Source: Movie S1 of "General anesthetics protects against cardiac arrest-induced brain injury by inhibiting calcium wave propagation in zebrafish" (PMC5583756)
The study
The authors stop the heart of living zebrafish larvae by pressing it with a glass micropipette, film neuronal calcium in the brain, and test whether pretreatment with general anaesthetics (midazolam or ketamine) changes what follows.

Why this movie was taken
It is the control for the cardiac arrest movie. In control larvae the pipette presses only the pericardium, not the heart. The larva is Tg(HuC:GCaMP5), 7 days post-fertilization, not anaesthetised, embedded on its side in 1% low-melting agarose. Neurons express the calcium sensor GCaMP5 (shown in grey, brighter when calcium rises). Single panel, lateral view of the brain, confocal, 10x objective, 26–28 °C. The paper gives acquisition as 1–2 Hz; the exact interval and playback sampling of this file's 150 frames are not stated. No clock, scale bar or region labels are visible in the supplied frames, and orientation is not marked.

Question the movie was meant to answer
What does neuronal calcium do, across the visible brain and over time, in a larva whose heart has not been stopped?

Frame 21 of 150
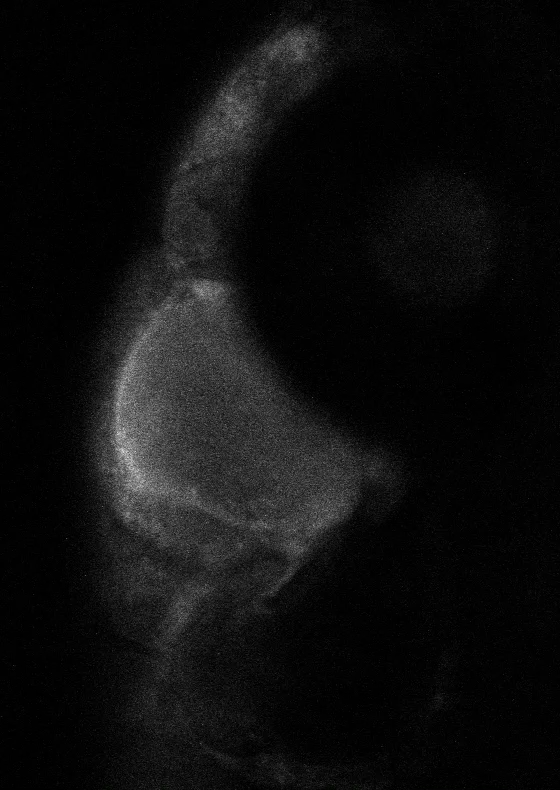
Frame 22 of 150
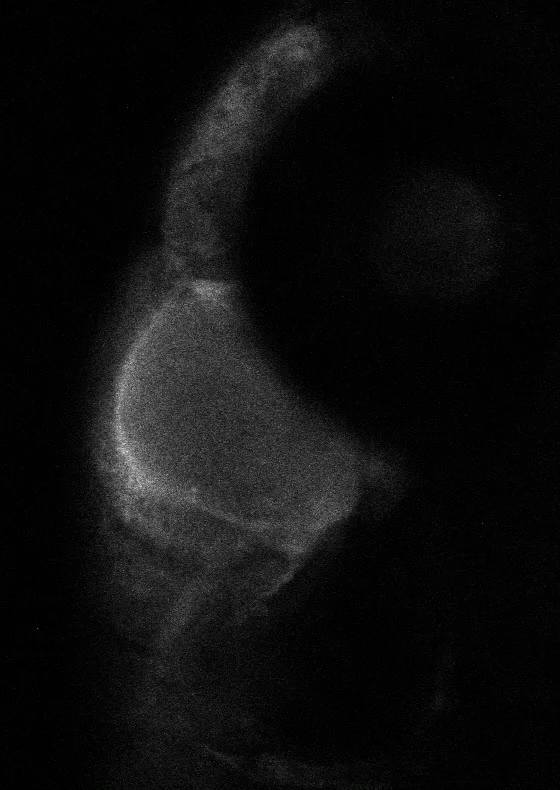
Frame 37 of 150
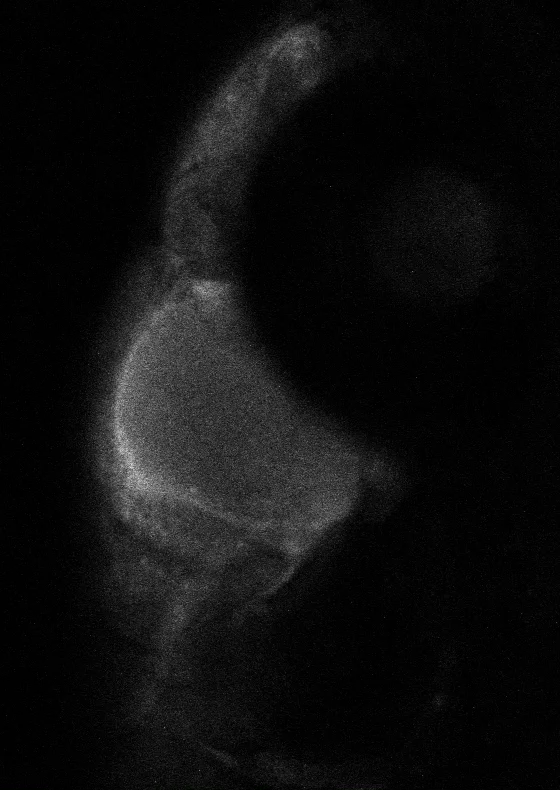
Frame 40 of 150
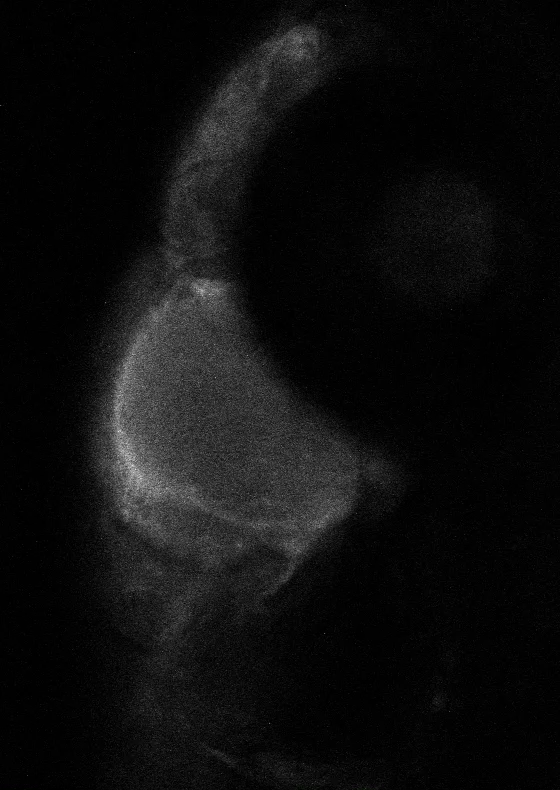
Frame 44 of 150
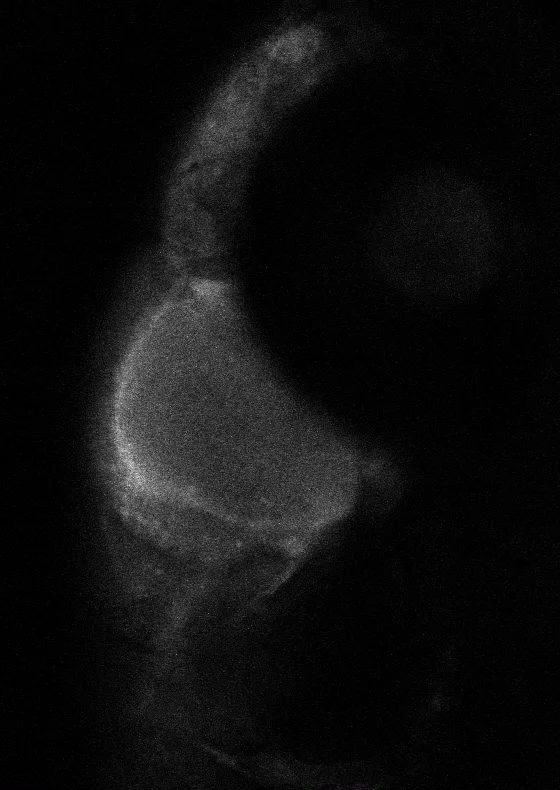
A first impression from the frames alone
The tectal band may join the hindbrain only when the eye or head moves. Frames and notes: the hindbrain streak flares at frames 5, 37 and 138 without the tectal band, and at 21, 96, 113 and 149 with it. Signs of movement fall with the joint events: the lens changes at 22, 96 and 113, and the image has a scan-line cut at 149. No such sign was noted for the streak-only events. Inference: the streak may carry a drive that often stays below movement threshold, with the tectal band recruited when a movement is made, as motor command, corollary discharge or sensory feedback. The alternative is that movement changes depth and falsely brightens the band. Against that, most of the tectum changes little and the same sector returns each time.

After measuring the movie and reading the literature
Movement does not separate the two event types
In one unanaesthetised fish larva, seven brief hindbrain flashes came with or without a flash in one patch of the visual midbrain, but the brain image also shifted in two of the three without it, so movement alone does not decide whether the patch joins.

This cannot be settled here: no motor recording, red reference or second comparable fish. What can be tested is whether movement separates the two kinds of flash in one larva.

The larva is awake and held in agarose, so spontaneous attempts to move are expected. A hindbrain streak flashes in 7 of 7 listed events (+16 to +54%). A patch of tectum joins in four, by 17-20% at frames 21, 96 and 149 and by 7% at 113. It is absent at 5 and 138, while 37 shows a weak rise in its upper half. The patch returns to the same place in the three strong events.

The movement rule fails for the brain image. Displacement is in the top 5% of frames in 2 of 3 streak-only events and 2 of 4 joint ones, and no brain measure differs between classes (permutation p 0.43 to 0.86). Frame 138 is the one streak-only event without detectable movement.

The eye gives weaker counter-evidence, and it leans the reader's way. If the following frame may count, lens jumps are larger in joint events (p 0.06) and lens brightness rises in 3 of 4 joint against 0 of 3 streak-only events (p 0.17). Same-frame tests show nothing (p 0.46, 0.49). Frame 149 has the patch with no clear lens change, and frame 70 has the second-largest lens jump with no clear flash. A link to large eye movements therefore remains possible but unproven.

The image is drawn line by line. At 113 only the lower half of the patch is lit, and tectal brightening starts mid-frame in 21, 113 and 149. A simple model with assumed decay lets scan timing hide the patch in 17-43% of detected events, against 3 of 7 observed. But at 5 and 37 the image had already moved in rows scanned before the patch, which suits that account poorly. It may explain 138. The row fit also responds at frames 5 and 134, so it is only suggestive.

A depth artefact is unlikely: similar movement at 5 and 37 leaves the patch without a comparable flash, and at 149 the patch is bright above the tear. It is not excluded.

The source paper shows controls as flat and plots only the arrest wave. Local swim-related calcium in tectal neuropil is already published with nerve recordings (PMC10667368), and tectal activity tied to turn side is reviewed in PMC6021757. What is left is small: 3 of 7 hindbrain events in one fish lack the tectal patch, for an unknown reason, and brain movement does not explain it.

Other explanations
1. Reader's rule, patch joins only when eye or head moves: about 5% as stated. Brain movement in 2 of 3 streak-only events contradicts it.
2. Narrower form, patch joins with larger eye movements: about 15%. For: lens jump p 0.06; lens brightness up in 3 of 4 joint and 0 of 3 streak-only. Against: 149 has the patch without a clear lens change; frame 70 has a 2.94 px jump without a clear patch; chosen after seeing the data.
3. Selection by action type or strength: about 30%. For: frame 5 had moved before the patch was scanned, yet no patch; the three streak-only events share an upward forebrain step (+0.45, +0.56, +0.29 px; joint +0.28, -0.48, -0.60, -0.15). Against: 138 and 149 steps lie inside the null; seven events.
4. Scan timing as the main cause of the split: about 20%. See above; frames 5 and 37 fit poorly.
5. Depth or motion falsely brightening the patch: about 10%. For: no red reference; tears and steps are present. Against: brain movement at 5 and 37 matches that at 21 and 113 without a comparable patch flash; in 149 patch rows 392-418 are +16% above the visible tear at row 435.
Rivals 2-4 are reasons for the split within the motor explanation and can combine.

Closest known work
Nearest: PMC10667368 (opened passages). Spontaneous swims in larval zebrafish come with local, brief calcium transients in the tectal neuropil (pan-neuronal GCaMP5G), clustered in deep and most superficial layers, with torus longitudinalis as likely entry. Same: indicator family, organism, local tectal activity around spontaneous motor events. Differs: nerve recordings and fast imaging. Left as new: only that some hindbrain events lack the patch, in 3 of 7 events of one fish and unexplained.
PMC4841782 (opened passages): brain-wide activity with spontaneous swims and turns, mostly hindbrain, weaker in torus longitudinalis and midbrain; direction tuning differs between regions. No such tectal patch in the passages read.
PMC6021757 (opened passages): review; spontaneous tectal assemblies tied to tail movements, turn side opposite the active tectum in 93% of cases. Shows recruitment can depend on movement type.
PMC6134141 (opened passages): medial hindbrain stripe active with swimming in HuC:GCaMP5G; identity with this streak is not shown.
PMC13766609 (abstract only): saccadic suppression in tectum.

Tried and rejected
Duplicate frames: none near-identical. Background brightness: at most 1.5 SD at events. First registration and first scripts failed on a library argument, replaced. Row-tear detector missed the visible tear at 149, so its null does not count. Edge jitter separated only frame 96. Hindbrain jump ranks 91-99 at all seven events but is contaminated by the streak's own brightening, so not used. Scan timing as a full explanation was lowered after the model and the early movement in 5 and 37. The seven searches returned no paper reporting hindbrain events split by tectal recruitment.

